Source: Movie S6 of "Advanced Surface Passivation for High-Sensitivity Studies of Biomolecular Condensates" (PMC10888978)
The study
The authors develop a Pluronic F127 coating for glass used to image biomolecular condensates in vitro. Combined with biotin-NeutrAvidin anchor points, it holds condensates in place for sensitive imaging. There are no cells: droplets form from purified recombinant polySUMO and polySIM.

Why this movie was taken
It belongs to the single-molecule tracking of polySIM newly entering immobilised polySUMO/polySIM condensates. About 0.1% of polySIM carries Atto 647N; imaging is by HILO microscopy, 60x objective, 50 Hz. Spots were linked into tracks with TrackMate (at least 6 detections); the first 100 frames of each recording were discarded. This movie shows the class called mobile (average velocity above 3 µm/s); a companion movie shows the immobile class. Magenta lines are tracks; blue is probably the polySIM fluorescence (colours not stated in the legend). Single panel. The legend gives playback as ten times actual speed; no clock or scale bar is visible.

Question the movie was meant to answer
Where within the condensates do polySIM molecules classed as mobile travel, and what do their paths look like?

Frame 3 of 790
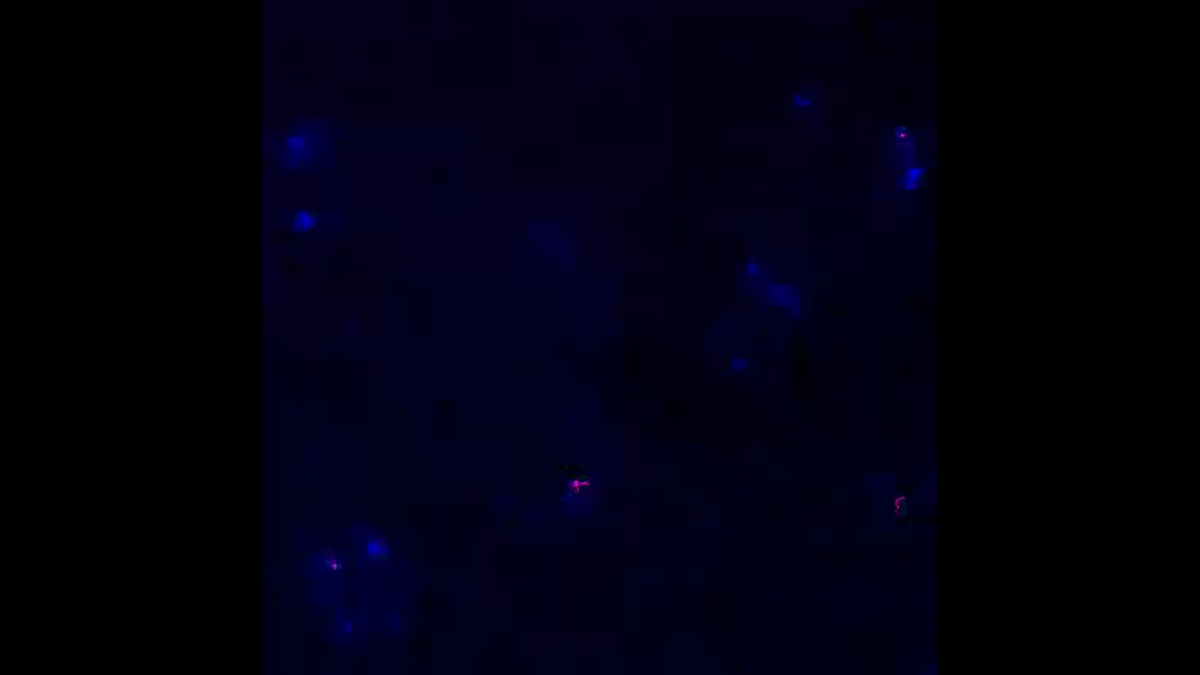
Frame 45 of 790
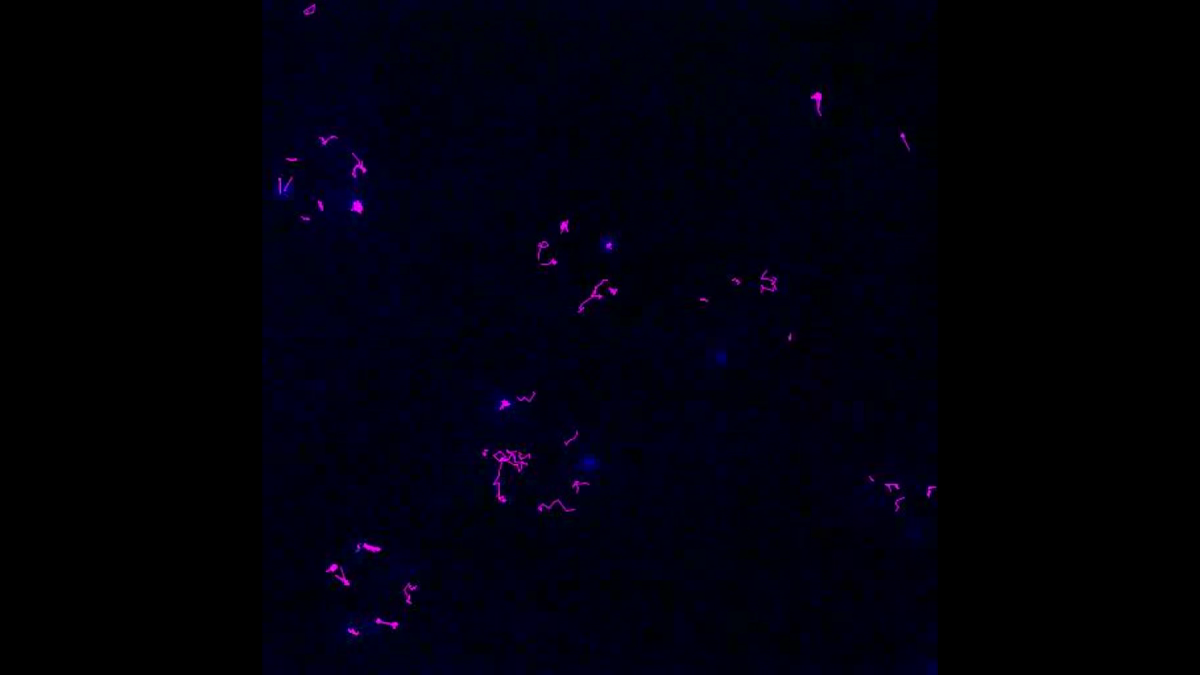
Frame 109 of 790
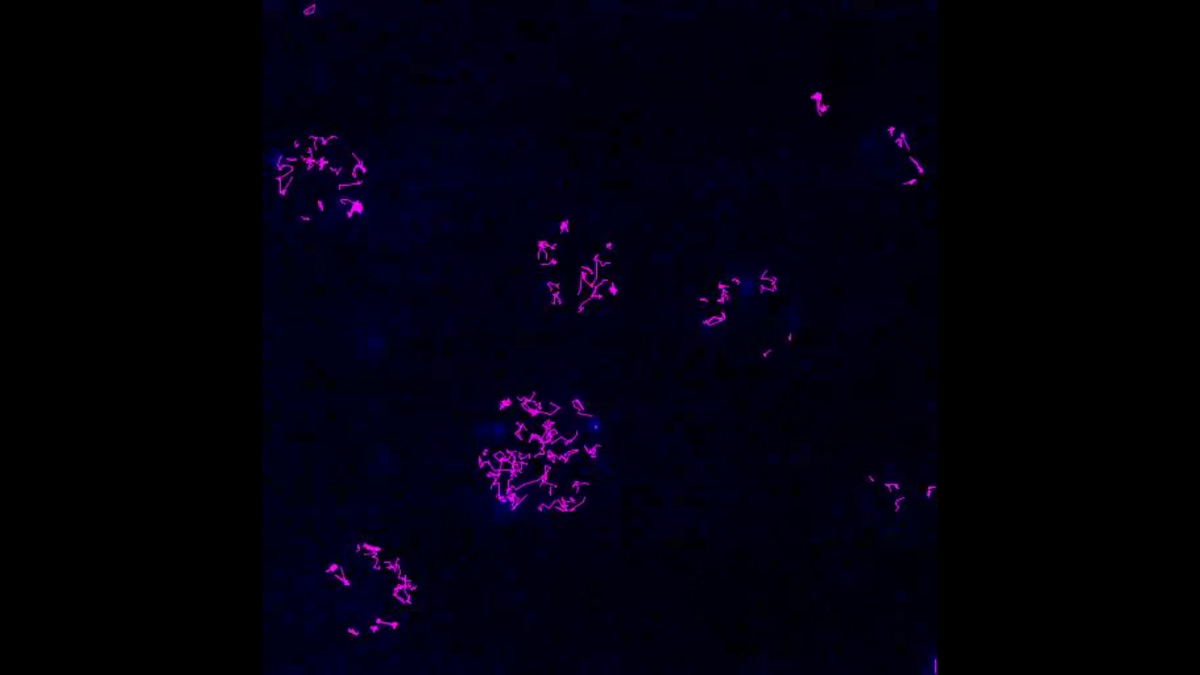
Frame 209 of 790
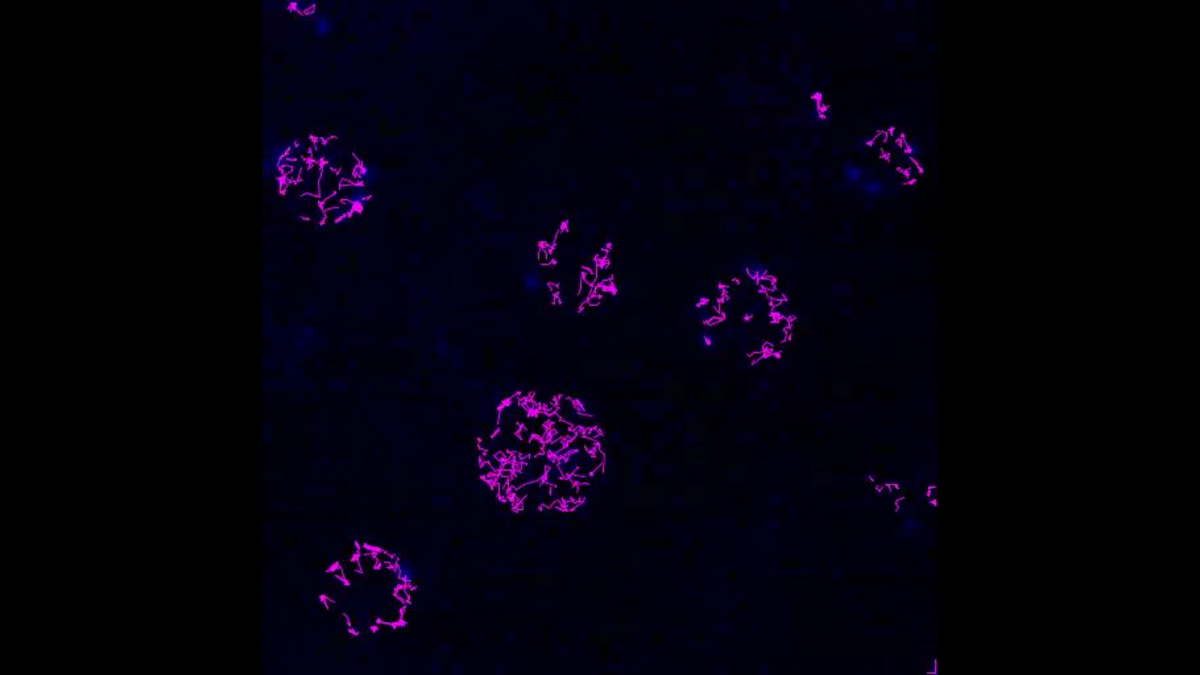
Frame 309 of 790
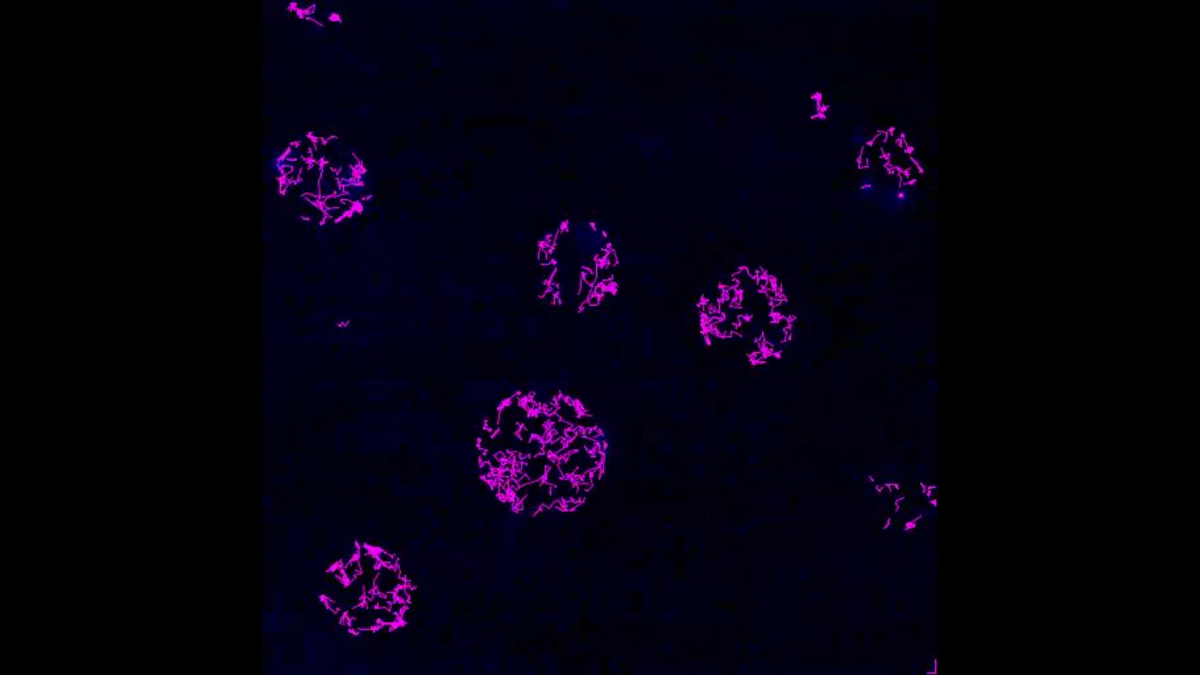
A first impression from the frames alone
Mobile and immobile polySIM divide the droplet differently. Seen here: mobile tracks end up across almost the whole disc. According to the earlier notes on the companion movie, immobile tracks line the outlines several times more densely than the interior. Inference: a uniform network sampled to its middle should let molecules stall everywhere, so the rim may have more free SUMO, slower release or surface ordering. Established: a thin optical section or projection changes how shells and interiors appear, but the same optics apply to both classes. Brightness-dependent speed errors could still separate them artificially.

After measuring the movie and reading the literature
Stuck molecules line the droplet; moving ones fill it
In these protein droplets, molecules that hardly move sit mostly at the droplet's edge while fast-moving ones are found nearly throughout, and the paper itself already plots and discusses this difference.

First, what could not be tested: depth (no 3D), switching within a track, spot brightness under the drawn lines, and any second field.

The droplets are built from polySUMO and polySIM. A few polySIM molecules carry a dye, and each is followed and sorted by average speed into mobile or immobile. The first reader noted that mobile paths fill the droplets while immobile ones line the outlines. In 7 of 7 measured droplets that is correct. Outlines came from the all-tracks movie S3 and were applied to S5 and S6, which show the same field. Immobile tracks are 4.8 to 10.6 times denser in the outer 250 nm than inside; for mobile tracks the ratio is 0.84 to 1.77. The contrast survives other rim widths, track-size cut-offs and shuffled labels.

Several measurements limit it. Mobile molecules are themselves slightly richer at the rim than a uniform diffuser should be, and two droplets keep sparse cores. The speed cut is a 60 nm step per frame, near plausible localisation error; counting every compact "mobile" mark as stuck roughly halves the immobile ratio to 3.9, though all seven droplets keep it.

Geometry does not remove the effect. Uniformly placed stuck molecules never exceed a ratio of 0.96 in any simulated slab, and reflection at the boundary rarely makes a mobile molecule look stuck. A surface layer can give anything from about 2 upward depending on focus and slab thickness, so whether any stuck molecules are truly interior remains open.

The rim share of immobile tracks shows no significant change during the movie, which speaks mildly against slow penetration. Whether the rim has more free SUMO, releases molecules slowly, is more viscous, or catches molecules docking from outside is untested here.

The finding is the paper's own. Figure 5E plots the ring, 5F tests rim against centre in seven condensates (P=0.0005) and 5G draws more binding sites at the periphery; the text cites Movies S5 and S6 for it. Figure 4 and the supplement add no control for it. The PNAS version adds viscoelasticity, conformation and surface tension as alternatives. Related surface trapping is reported for FUS condensates and for mRNA at granule boundaries in cells. Low novelty.

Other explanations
1. Boundary confinement makes mobile molecules look slow. Against: simulated mobile tracks fall below 3 µm/s in 0-1.3% at rim and 0-1.1% at centre; immobile rim marks are as compact as interior ones, radial/tangential SD 34.5/36.7 versus 34.7/32.9 nm. 0.05.

2. Localisation error or dimness splits the classes. For: the cut is a 60 nm step per frame; with 40 nm error a stuck molecule has median speed 3.5 µm/s; many 'mobile' marks are compact, 110 rim and 146 centre under 300 nm. Treating all as stuck lowers the effect from 7.2 to 3.9 but keeps it in 7 of 7. Halo brightness shows no dimmer centre for immobile spots (35 versus 29-31), a weak test on compressed overlays. Sole cause 0.05; contributor 0.4.

3. Projection and mean-position bias. They lower the mobile rim count in simulation (0.17-0.93) and cannot produce the immobile ring from a uniform distribution, but unknown slab depth can change its height greatly. Contributor.

4. Newcomers have not reached the core. Against: mobile tracks reach it; immobile rim share by quarter 0.81, 0.82, 0.79, 0.73, first versus last p=0.20. For: the mobile rim share falls 0.45 to 0.34 (p=0.065) and the mild mobile rim excess and sparse cores are what partial penetration would give. 0.15.

5. Direct docking at the interface before entry: not excluded, 0.3.

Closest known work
Nearest: PMC10888978 (opened), same data, same contrast, same explanation. Nothing about the finding is left as new; only my depth profile, geometric null models and reclassification test are added.

PMC11145189 (opened in passages): peer-reviewed version, same result with more alternatives.

PMC12047979 (opened in passages): FUS condensates; immobile, confined and normal tracks, nanodomains shifting to the surface with guest molecules and ageing. Same kind of result, different protein.

PMC10264073 (opened in passages): PSD condensates, switching between confined and mobile states; no rim-centre split in the passages read.

PMC10526803 (opened in passages): mRNA confined at granule boundaries in cells, explained as interface adsorption; RNA in cells.

PMC11424094 (opened in passages): theory of interface resistance, naming SIM-SUMO as able to saturate its bonds; no tracking.

PMC12262706 (opened in passages): tethering removes whole-droplet motion from tracking; no such result in the passages read.

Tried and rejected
Pixel coverage alone is biased by overlap, so tracks were rebuilt. Blue brightness under drawn marks is contaminated by the overlay; an annulus avoiding drawn pixels was used and stays weak. My earlier statement that a surface shell gives only 2.6 holds only for full projection in one simulation and was withdrawn after varying slab and focus. 'Nearly flat' mobile density was narrowed after comparison with the uniform null. Fall of mobile rim share over time is not significant (p=0.065) and open to overlap loss. Switching within tracks was not testable.

